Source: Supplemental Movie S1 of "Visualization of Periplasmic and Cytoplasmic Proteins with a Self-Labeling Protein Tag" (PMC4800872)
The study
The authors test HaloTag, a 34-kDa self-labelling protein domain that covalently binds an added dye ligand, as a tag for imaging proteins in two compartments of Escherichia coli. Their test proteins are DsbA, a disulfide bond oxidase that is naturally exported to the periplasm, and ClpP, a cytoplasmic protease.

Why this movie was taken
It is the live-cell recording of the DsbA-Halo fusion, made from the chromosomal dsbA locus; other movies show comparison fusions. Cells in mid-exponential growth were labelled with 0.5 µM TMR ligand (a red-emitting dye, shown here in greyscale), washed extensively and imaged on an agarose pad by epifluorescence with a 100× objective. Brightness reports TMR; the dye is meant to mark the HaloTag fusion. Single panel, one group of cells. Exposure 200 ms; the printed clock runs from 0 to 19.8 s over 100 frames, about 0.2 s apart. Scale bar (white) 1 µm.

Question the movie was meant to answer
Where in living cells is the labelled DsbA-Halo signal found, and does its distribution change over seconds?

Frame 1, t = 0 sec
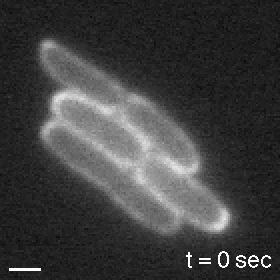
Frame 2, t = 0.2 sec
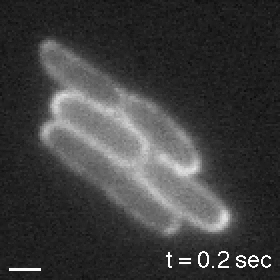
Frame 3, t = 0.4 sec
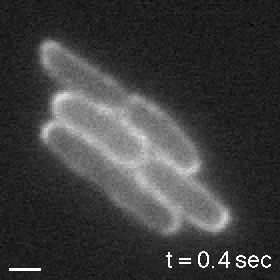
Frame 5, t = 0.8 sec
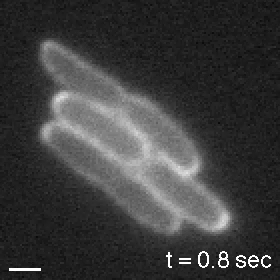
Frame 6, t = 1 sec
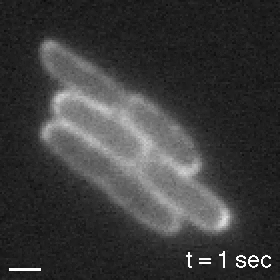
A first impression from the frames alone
Labelled fusion becomes relatively more polar because caps fade more slowly than flanks. Frames: the outlines and interiors dim throughout, but the main outer caps stay bright to 19.8 s. The notes estimate a loss of nearly two-fifths for flanks and interiors and about a fifth to a quarter for caps. Inference: one freely mixing periplasmic pool under even light should fade in step everywhere, however roomy the pole. The polar share therefore probably includes fusion that exchanges slowly, is retained (for example partly aggregated HaloTag) or carries a more light-resistant dye. A slow focus drift that sharpens the caps is the main competing explanation. The earlier comparison reports no such caps for DsbA-sfGFP but similar caps for DsbA-HaloSS, which points to the tag or dye rather than DsbA; those recordings are not visible here.

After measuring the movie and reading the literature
Dyed protein fades slower at free cell ends
In one filmed group of E. coli carrying a dye-labelled periplasmic protein, six of six outward-facing cell ends kept relatively more brightness than the cell sides over 20 seconds, by about a fifth on average; three ends in a GFP version did not, and the cause is untested.

What is untested comes first. Nobody bleached one pole, swapped the ligand or fixed the focus here, so the cause of the pattern is open. The one mobility clue available, cap flicker, looks the same as in the GFP control and speaks against a large sluggish polar pool.

DsbA is a soluble periplasmic enzyme. If its labelled form mixes around the cell within seconds (expected, not measured here), even light should fade pole and side together, however much protein sits at the pole. In Movie S1 it does not. With drift removed and the rim's brightest line followed, outward caps keep 0.82 of their signal, free flanks 0.68, interiors 0.65. All six caps end above the flank mean; the average gain is 1.20, and 1.18-1.23 with any one cap removed. By a stricter comparison with cap-length stretches of flank, four of six stand clear. Wide disks agree. Poles touching neighbours behave like flanks but overlap other rims. All this is one field.

Focus is the strongest rival. The image sharpens by about 18%. The sfGFP movie sharpens similarly, yet its three caps fade with the flanks, 0.99 (0.95-1.04), also when compared at equal fading. Edge widths hardly move and artificial blur changes cap/flank too little. In the HaloSS-TMR movie, three of three caps gain to 1.28 in mid-movie, but the gain is later lost and follows image sharpness, so that repeat is weak. GFP and TMR also used different light.

The first reader's reasoning needs one repair. Slow exchange lets pole and flank diverge but does not slow fading: a trapped dye bleaches like a mobile one. Either the polar dye has another effective fading rate, or fusion is arriving at the pole. Packed TMR is dim and recovers when a neighbour bleaches, and HaloTag is admitted not to be truly monomeric, though the paper's evidence is a ClpP fusion. Caps also shift slightly outward, as they do in sfGFP without mean gain.

The paper reports weak polar accumulation in both fusions and moving dim foci; the text and figures read give no fading by position. The nearest opened work shows insoluble granules collecting at periplasmic poles. What remains is a modest measurement, a caution for bleaching or mobility work with this fusion rather than a demonstrated polar pool.

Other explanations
(1) Optical: focus drift, tilt or haze, about 28%. FOR: sharpness rises about 18% (1.71-2.02) with the cap gain; in S5 it rises and falls broadly with cap/flank (2.0 to 2.5 to 2.1). AGAINST: sfGFP sharpens similarly (2.48-2.90) with no mean cap gain; edge widths of caps and flanks barely change (one exception, L-SE cap, 11.1 to 8.4 px, probably a neighbour's rim); flank/interior gain is similar in both (1.04, 1.06); blur to sigma 4 px changes cap/flank by only 7% while cutting flank/interior 11%; both ends gain. Two-dimensional blur is not a true 3-D defocus test, so this stays open. (2) Net redistribution of mobile fusion into the poles, e.g. polar periplasm widening on the pad, about 20%. FOR: needs no special dye; cap ridges move outward 0.3-1.0 px. AGAINST: sfGFP caps also move outward without mean gain. (3) Uneven illumination, about 5%: cluster centre fades most, but interior profiles fall within about 0.7 µm of the pole and then flatten. (4) Display nonlinearity or clipping, about 4%: no rise of retention with brightness; flank starting at 146 keeps .61, cap at 163 keeps .75. (5) Registration error, about 3%: it exaggerated the rigid map, but peak-following and wide disks keep the effect.

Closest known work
Nearest opened: PMC3366950 (passages): formazan granules form in the E. coli periplasm, collect and become fixed at the poles, with a model of spontaneous polar capture of aggregates. Same compartment and place; differs in being an insoluble small molecule, with no fading or fusion protein. What is left as new is only the measurement: a periplasmic Halo-TMR fusion fading more slowly at outward poles in one field, not seen with sfGFP. PMC4800872 (opened, source): static weak polar signal, no fading comparison. PMC11908412 (passages): TMR self-quenches at short dye-dye distance and bleaching one dye relieves it; peptides and proteins, not cells. PMC3813593 (passages): partly immobile envelope fusions over 20 s in P. aeruginosa; another species, no polar fading. PMC6536506 (passages): TMR-HaloTag in E. coli cytoplasm, single-step bleaching. PMC5957405 (search result only): Tsr old-pole cluster more stable; membrane receptor.

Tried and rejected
Rigid-registration ratio map: exaggerated polar hot spots because the cluster seems to stretch 1-2%; replaced by ridge and wide-disk measures. Brightness-dependent fading: not seen. Fluctuation test for slow clumps at caps: no difference from sfGFP, against the leading reading. Artificial blur: does not make the pattern. Single-cap leverage: rejected by leave-one-out. Cap-length flank windows: 2 of 6 caps not separable. First/last-frame comparison in S5: misleading, since the rise is mid-movie and later lost. Cap/interior ratio alone: unsuitable, as rim/interior rises 5-8% in sfGFP too. In sfGFP single caps scatter (a-W +6%, c-E -11%), so differences of that size in one cap mean little. Literature searches found no report of this.

